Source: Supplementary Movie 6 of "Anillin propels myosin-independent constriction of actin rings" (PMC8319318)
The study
The authors mix purified proteins in glass flow channels, with no cells, and ask how anillin, a non-motor protein that crosslinks actin filaments, affects the arrangement and movement of those filaments.

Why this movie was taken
It tests anillin together with actin filament disassembly. Rabbit muscle actin filaments of two kinds are mixed with 12 nM human anillin-GFP: short filaments stabilised by phalloidin, and non-stabilised filaments. Latrunculin A (80–200 nM) is added to promote disassembly of the non-stabilised ones. No filaments are fixed to the glass; methylcellulose helps keep them near the surface. Imaging is by TIRF fluorescence microscopy. The text describes Atto647 label on stabilised and rhodamine on non-stabilised filaments, but the source does not say which of the displayed colours (cyan, magenta, yellow) shows which component. Single panel. The clock runs from 00:00 to 25:00, read as min:s (units not printed), about 30 s per frame. Scale bar 5 µm.

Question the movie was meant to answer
What happens over time to the lengths and relative positions of stabilised and non-stabilised filaments when anillin is present?

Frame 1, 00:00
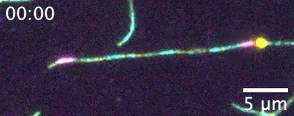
The system is a minimal, motor-free actin network: filaments that can shrink, filaments that cannot, and anillin to hold them together. Phalloidin locks subunits into the short filaments, while the non-stabilised filaments can lose subunits from their ends, a loss that latrunculin A favours, mainly by keeping free monomers from re-adding. Anillin has several actin-binding sites, so it can bridge neighbouring filaments. With no myosin and no ATP-driven stepping by anillin, any directed sliding would need another source, such as crosslinkers that keep hold of a receding filament end or that favour greater overlap; human anillin does prefer filament overlaps and slides actin along microtubules to lengthen them (PMC12402178). Thermal motion is also possible, since nothing is fixed to the glass.

At the start, one long filament or thin bundle, probably non-stabilised, runs nearly straight and continues out of view. Two short segments, 1.5–1.7 µm long, probably the stabilised filaments, lie along it roughly 20 µm apart. Their close alignment with it suggests anillin crosslinking. One sits just inside the long filament's visible end, leaving a short tail beyond it. The other abuts a compact, very bright body, possibly an anillin-GFP cluster, although the marker assignment is not given. Of the long filament's two labels, one is patchy and the other smoother; the patches may be unevenly labelled actin rather than bound anillin. A single frame cannot show whether disassembly has begun.

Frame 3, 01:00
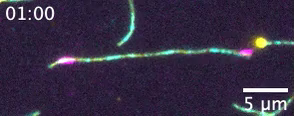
The long filament has come free of the bright body at one end, so that end now fluctuates in solution while anillin probably keeps the short stabilised filament bound to it. By 00:30 the end has swung about 1 µm sideways, carrying the short filament with it, and it is still displaced at 01:00. The body and the filament on its far side stay put. This corrects the earlier reading of one continuous filament: there are now two, either because one was cut at the body or because two separate filaments met there. Loss of a crosslink, breakage or local disassembly could each explain the release.

The sideways swing looks like thermal bending of a freed end, not sliding. The two stabilised filaments remain about 20 µm apart, and the tail at the opposite end has not measurably shortened. Slight offsets between labels at the moving tip may come from sequential channel acquisition, so they do not show the filaments separating.

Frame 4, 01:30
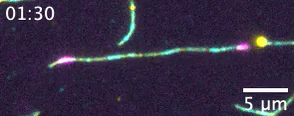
The freed end may now be receding with its stabilised filament still attached, the first hint of the coupled movement this assay was designed to test. The stabilised filament swings back about 0.6 µm toward its original line and also moves about 0.5 µm inward. It ends up closer to a bright patch on the long filament that stays in place, so bending alone does not easily explain the shorter distance. Loss of subunits from this end, with anillin re-forming bonds on the remaining lattice, would fit. So would diffusive sliding of the stabilised filament, or the loose tip tilting out of the TIRF field; one step cannot separate these.

The opposite end and its tail are essentially unchanged, so any shortening is confined to the released end. The stabilised filaments are now slightly less than 20 µm apart. A compact spot also appears on the neighbouring filament, perhaps a small anillin cluster landing there.

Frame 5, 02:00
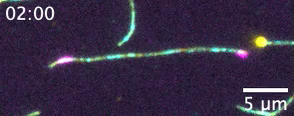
Over this interval the freed end mainly bends again, with little sign of further recession. Its stabilised filament swings about 0.8 µm sideways, back toward the side it occupied at 01:00, but its distance along the long filament from the stationary bright patch changes by no more than about 0.2 µm. The inward step at 01:30 has therefore neither clearly continued nor reversed; slow or intermittent subunit loss remains possible, but so does a single diffusive slip.

The stabilised filament has now stayed at the tip through repeated swings in both directions, which supports a bond that resists thermal forces, probably several anillin crosslinks along the overlap. The opposite end keeps its tail and its stabilised filament in place, so disassembly is not measurable there.

The spot on the neighbouring filament is gone, so it was at most a brief visit rather than a stable anillin cluster.

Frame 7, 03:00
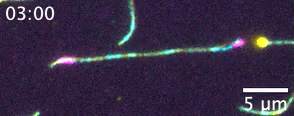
The released end is now shortening, and anillin probably keeps the stabilised filament bound to it as it recedes. That filament stays almost still until 02:30, then moves about 1.4 µm sideways by 03:00, level again with the bright body it once abutted, yet a gap of roughly 1 µm remains. Over the same 30 s it comes about 0.4 µm closer to the bright patch on the long filament, and it is now about 2.7 µm from that patch, compared with 3.6 µm at 00:00. The patch keeps its distance from the other label patches along the long filament, so the filament has not simply slipped back on release: its arm beyond the patch has become shorter. Loss of subunits from the tip, with crosslinks re-forming inward, fits best, although tilt of the swinging tip may add to single steps.

The stabilised filament is still at the tip and has followed the reversal in curvature, as expected if several crosslinks hold it through both bending and recession. The two stabilised filaments are now about 19.3 µm apart, versus 19.9 µm at 02:00, nearly all from the released end. At the tailed end any inward shift is near the measurement limit.

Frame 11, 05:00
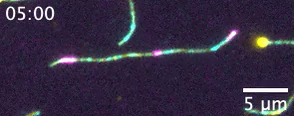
Anillin has probably just recruited a third stabilised filament. A short segment, about 1 µm long, appears along the middle of the long filament at 04:30, nearly 10 µm from the one near the tailed end, and is in the same place at 05:00. Neither earlier stabilised filament moved there, so it most likely came from solution, and 30 s of holding still suggests capture by crosslinks rather than a passing collision. It adds an internal marker: tip loss alone should not move it until an end reaches it.

The free end stays near its mean line until 04:30, then swings outward by about 40° by 05:00, carrying its stabilised filament. The bend is concentrated at the stationary bright patch, which therefore may be a pinning point or a stiffness boundary. Measured along the bend, the stabilised filament comes about 0.3 µm nearer that patch over these 2 min, mostly before 04:00, while the tailed end's tip is unchanged. The released end therefore keeps receding, more slowly than in the first 3 min.

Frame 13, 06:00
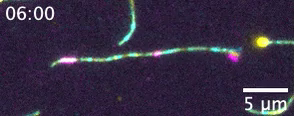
The free end holds still for about 30 s, then thermal motion sweeps it back across its mean line, probably with its stabilised filament still bound. Until 05:30 the outward bend is unchanged, with the stabilised filament about 2.3 µm from the bright patch. At 06:00 the tip lies fanned out, with its labels in different places and the stabilised filament about 1 µm to one side. If the channels are recorded in turn, this is one tip caught mid-swing, although partial loss of anillin crosslinks is possible until it settles. The separation is informative: one of the long filament's two labels brightens near the tip, over a stretch about as long as the stabilised filament, while the other does not. That label is probably anillin, which concentrates in filament overlaps in other work (PMC12402178).

The bright patch moves little while the kink there straightens and the filament just inward bows about 0.3 µm the other way. This favours a pivot, such as a local surface contact, over a permanent kink.

The third stabilised filament has now held its place for 90 s, strengthening the case for capture by crosslinks. At the tailed end, any shortening is within frame-to-frame variation. The mid-swing tip cannot be measured reliably, so whether recession continues into 06:00 is open.

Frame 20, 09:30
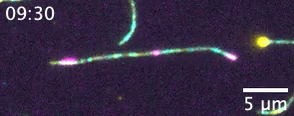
The released end pauses and then resumes losing length, and anillin probably keeps its stabilised filament attached. By 06:30 the fanned-out tip has realigned, so any loss of crosslinks at 06:00 was not lasting. The end then holds one outward bend, making its length easier to judge: the stabilised filament stays about 2.3 µm from the bright patch until 08:00, then comes about 0.45 µm nearer by 09:30, without being left behind by the tip. New crosslinks forming inward as the edge recedes could explain this without a motor. The middle stabilised filament stays put, as expected if loss is at the tip.

The tailed end has loosened but not measurably shortened. Its stabilised filament appears displaced sideways between 07:30 and 08:30 and is back in register by 09:00, probably thermal swings caught between channels. At 08:00, with the stabilised filament displaced, one label on the long filament is brightest along a stretch matching its length and the other is not, again as expected for anillin concentrated in the overlap. By 09:30 the nearby filament has straightened.

The recurrent, sustained bend at the patch weakens my earlier preference for a simple pivot over a lasting kink.

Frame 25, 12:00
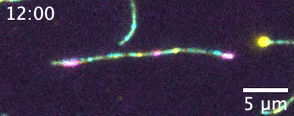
The long filament is still shortening, and anillin probably keeps each stabilised filament near its receding end. Measured along the bends from the middle stabilised filament, which stays put, the released tip and its stabilised filament come about 0.5 µm closer by 12:00. The tip draws inward even as the kink straightens in the last 30 s, which should have pushed it outward, so recession is now more convincing than bending. At the other end, the tail tip and stabilised filament move inward by about 0.25 µm, the first hint of shortening there, though thermal wobble is nearly as large.

Compact bright spots join the filament on either side of the middle segment at 10:00 and 10:30, and both hold position. They may be anillin clusters or captured actin fragments; marker identity is unknown.

The patch at the kink now shifts sideways with the straightening filament and the bend moves inward, so neither a fixed surface contact nor a permanent kink fits well.

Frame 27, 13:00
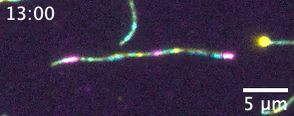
Thermal bending dominates this minute, with no measurable further shortening, while anillin probably keeps all three stabilised filaments attached. By 12:30 the stabilised filament at the tailed end has swung about 0.4 µm sideways. It was out of register with the long filament's other labels at 12:00 but lines up again at 12:30 and 13:00, more like a swing caught between channels than lost crosslinks.

From the middle stabilised filament to the released tip, the length changes by less than about 0.1 µm, so the earlier recession neither continues clearly nor reverses. Subunit loss there may be slow or intermittent. At the tailed end, the stabilised filament keeps the inward position it reached at 12:00, relative to fixed label patches on the long filament, through this swing, so that small step looks real rather than wobble. The tail beyond it also keeps its length.

The bend now falls at the compact spot that joined beyond the middle filament at 10:00, not at the patch nearer the tip where it sat before. The arm beyond the spot swings down by about 0.4 µm. The spot may mark a place that bends readily, or may simply lie where the arm happens to flex.

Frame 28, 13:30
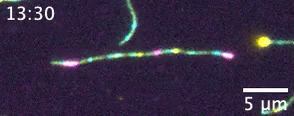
Thermal bending again accounts for most of the change, while anillin probably keeps the stabilised filament near the tailed end bound through another swing. That filament moves about 0.4 µm sideways and turns slightly, and the long filament just inward shifts about 0.3 µm the opposite way. A compact spot between them hardly moves and keeps its spacing from the stabilised filament. The end is therefore tilting as a connected unit, with no sign of the stabilised filament sliding along it. The tail beyond its outer edge keeps its length of about 1.3 µm, so subunit loss is not measurable there.

The long filament's labels, slightly separated along both arms at 13:00, now largely coincide, consistent with motion between channels rather than filaments coming apart.

At the released end, the stabilised filament is only about 0.1 µm closer to the middle one. That fits slow recession but lies within bending and measurement error, so this interval adds no firm evidence for directed sliding.

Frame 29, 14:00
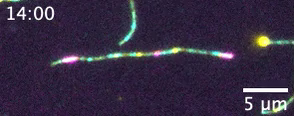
The tailed end swings back while anillin probably keeps its stabilised filament bound, so this is thermal bending again rather than net sliding. The stabilised filament moves about 0.4 µm sideways and tilts by roughly 15–20°, and the tail beyond it tilts the same way, its tip shifting about 0.2 µm in the opposite direction. The two stay nearly collinear, and the compact spot just inward barely moves. The bend therefore falls mostly between that spot and the stabilised filament, perhaps because the crosslinked overlap is stiffer than the filament beside it.

Neither end measurably shortens. The tail keeps its length, and both outer stabilised filaments hold their distances from the middle one to within about 0.1 µm, even as the bend at the compact spot beyond the middle filament sharpens slightly. The small decrease I noted at the released end at 13:30 has not clearly continued, so any subunit loss remains slow or intermittent over this interval.

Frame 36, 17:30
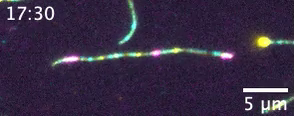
The network is nearly stationary: anillin probably keeps all three stabilised filaments bound while neither end measurably shortens. Over these 3.5 min, the outer stabilised filaments keep their distances from the middle one to within about 0.2 µm, with changes of opposite sign at the two ends, so I would not read directed sliding into them. The released end bends slightly by 14:30 and swings back by 15:00. The tail curls more by 17:30, which can account for its tip appearing about 0.2 µm nearer. Subunit loss therefore seems slow or stalled, possibly because bound anillin slows it or because available latrunculin acts weakly here.

The middle stabilised filament brightens by 14:30 and stays brighter. It may have settled closer to the glass, where TIRF excites it more strongly, or gained a second short fragment.

The arm beyond the compact spot that joined at 10:00 gradually dims, leaving a faint gap inward of the tip. The arm lifting from the glass, bleaching or local loss of labelled protein could explain this, but the two sides still move together, so severing is not shown. At 17:30 a compact spot, perhaps an anillin cluster, appears about 3.3 µm inward of the tailed end's stabilised filament; one frame cannot show whether it stays.

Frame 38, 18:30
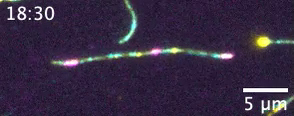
Thermal bending again dominates at the tailed end, while anillin probably keeps its stabilised filament bound. That filament moves about 0.4 µm sideways by 18:30. At 18:00 its signal lies beside the long filament's other labels, one of which is brightest along a stretch matching its length, as expected for anillin held in the overlap. They coincide again at 18:30, which suggests a swing caught between channels rather than lost crosslinks.

The tail uncurls and its tip returns about 0.15 µm outward, supporting the earlier view that curling, not subunit loss, had made it look nearer. Both outer stabilised filaments keep their distances from the middle one to within about 0.1 µm, so neither disassembly nor directed sliding is measurable.

The compact spot that appeared at 17:30, about 3.3 µm inward of the tailed end's stabilised filament, is gone by 18:00. It was therefore a brief visit by a small cluster or fragment, not a lasting attachment. Near the released tip, the faint gap is less distinct by 18:30, which further weakens severing as an explanation.

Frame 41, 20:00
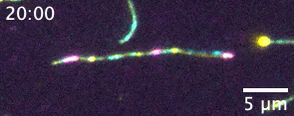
Thermal bending still dominates, and anillin probably keeps the stabilised filament near the tailed end bound through another swing. That filament barely moves until 19:00, then shifts about 0.4 µm sideways by 19:30 and tilts by roughly 15°, while its tail tilts with it in one line. This repeats the behaviour at 14:00 and supports a crosslinked overlap that is stiffer than the filament just inward.

About 2.3 µm inward of that stabilised filament, a faint patch already on the long filament suddenly brightens at 20:00 in a second label. A cluster, possibly of anillin or actin fragments, has probably landed there; one frame cannot show whether it stays bound. It lies inward of the stabilised filament, but not where the spot lost by 18:00 had been, so this is not a simple return.

At 20:00 the labels along the released arm split sideways, most likely a swing between channels. Both outer stabilised filaments keep their distances from the middle one to within about 0.1 µm, so disassembly and directed sliding remain unmeasurable.

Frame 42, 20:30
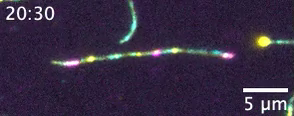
The tailed end swings back by thermal bending, and anillin probably keeps its stabilised filament crosslinked through the reversal. That filament moves about 0.4 µm sideways while its distance from the middle stabilised filament changes by less than 0.1 µm, so it rides with the long filament rather than sliding along it. This time the tail does not follow in line: its tip stays within about 0.15 µm of its old position, leaving a shallow bend at the outer edge of the stabilised filament. The tail beyond the overlap can therefore flex separately, as expected if only the crosslinked stretch is stiffened.

The cluster that brightened at 20:00 is still on the filament, next to the new bend, and has hardly moved. Persistence for 30 s favours binding over a passing contact, though its identity is unknown.

The labels along the released arm realign, supporting the between-channel swing reading. Neither end measurably shortens.

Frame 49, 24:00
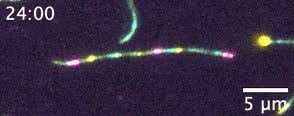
The long filament keeps its length at the released end, but the compact spot at its bend, which joined at 10:00, probably slides along it. Between 21:30 and 23:00 the spot shifts about 0.3 µm toward the released tip and stays there, while the middle stabilised filament and the one at that tip keep their spacing to within about 0.1 µm. The spot may be an anillin cluster or an actin fragment that rebinds at nearby sites, or protein redistributing within it. In other work anillin particles of several sizes diffuse along microtubules (PMC12402178). The sharp bend also spreads into a smoother arc, so the spot may have shaped it.

Near the tailed end, the stabilised filament drifts about 0.2 µm inward after 22:00, toward the cluster that brightened at 20:00. That cluster has held its place for 4 min, supporting binding. The tail tip shifts by less and keeps flexing, so slow sliding is possible, but tilt is not excluded.

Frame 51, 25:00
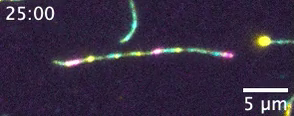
The long filament is nearly stationary at the end, with its main change at the tailed end, where anillin probably still holds the stabilised filament. That filament's signal had narrowed by 24:00 and now spreads again by 0.1–0.3 µm at both edges, back to roughly its earlier length. This fits the filament settling flat near the glass better than net sliding, though a captured fragment is possible. The outward return also weakens the inward drift suggested at 24:00. A second label brightens at its outer edge at 25:00; a last frame cannot show whether that protein stays. The tail tip holds still.

The interval-by-interval notes understate the cumulative change. The outer stabilised filaments began about 20.3 µm apart and are now about 17.2 µm apart along the bends, and the released tip lies over 2 µm from the bright body. About 2.4 µm of this comes from the released end, whose stabilised filament stays at the receding tip, probably as anillin crosslinks re-form inward. The rest, about 0.6 µm, is a slow inward creep of the stabilised filament at the tailed end, while the tail tip recedes about 0.4 µm and a tail remains beyond it. The first fits motor-free, end-coupled movement; the second may be slow sliding not tied to the tip.

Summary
Anillin probably crosslinks short, phalloidin-stabilised actin filaments to a long filament, probably non-stabilised, without a motor. At 00:00 two stabilised filaments lie about 20 µm apart along it: one abuts a bright body, the other sits just inside a tail. By 00:30 the long filament has come free of the body, and its released end swings thermally with the stabilised filament attached. That end recedes about 2.4 µm by 12:00, taking its stabilised filament with it, probably as subunits leave and crosslinks re-form inward: about 0.9 µm in the first 3 min, then more slowly with a pause around 06:00–08:00. A third stabilised filament is captured at 04:30 and stays nearly in place. Compact clusters, probably anillin, join around 10:00 and at 20:00. After about 12:00 the released end barely shortens, and bending dominates until 25:00. The outer stabilised filaments finish about 17.2 µm apart. At the tailed end the stabilised filament creeps inward about 0.6 µm over the whole movie and the tip about 0.4 µm, leaving a tail of about 1.5 µm beyond it.

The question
Largely yes. The stabilised filaments keep roughly constant length, while the long filament shortens, mainly at its released end. Label patches along the long filament keep a constant spacing of about 14.1 µm; the stabilised filament's distance from the patch just inward of that end falls from 3.6 µm (00:00) to 2.7 µm (03:00) and about 1.2 µm (12:00), then stays there. The stabilised filament stays at the tip, as end-coupled movement predicts, and a companion film of the same assay (Movie 7) shows the same coupling. Marker identities are unstated, but one label concentrates where a stabilised filament overlaps the long one, as anillin does in other overlaps (PMC12402178). The paper's anillin-free film (Movie 4) shows filaments fluctuating without bundling, but there is no anillin-free disassembly control here, so anillin's role in the movement is inferred.

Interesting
1. The two ends behave differently, and recession stalls after about 12:00. From 03:00 to 13:00 the released end loses roughly 0.9 subunits per second if the long filament is single, below the 5.8 per second of free ADP-actin barbed ends (PMC3181223). The stabilised filament in Movie 7 also slows after about 12 min, so the cause may be shared, such as anillin build-up; filament polarity could explain the difference between ends. The stall is fairly sure, the causes guesses. Test: polarity-marked filaments across anillin doses.

2. At the tailed end the stabilised filament creeps inward although a tail remains beyond it. Movement there is not tied to the tip: slow diffusive sliding is possible, or the tail is a separate fragment carried along. The creep is fairly sure, the cause uncertain. Test: uniquely labelled filament ends.

3. Compact clusters accumulate on the long filament, and the one at the bend shifts about 0.3 µm by 23:00. They carry the label enriched in overlaps, so mobile anillin assemblies are likelier than actin fragments. Accumulation is fairly sure, identity probable. Test: separate channels and photobleaching.

4. Neighbouring filaments fare unequally. The filament near the scale bar withdraws about 2 µm by 08:00 while the curve behind its tip stays in place, so it probably shortens; later it leaves view. The tip of the filament beside the long one hardly moves. Disassembly rate may depend on local anillin, bundling or polarity. Test: a wider field, relating shortening rate to anillin density.

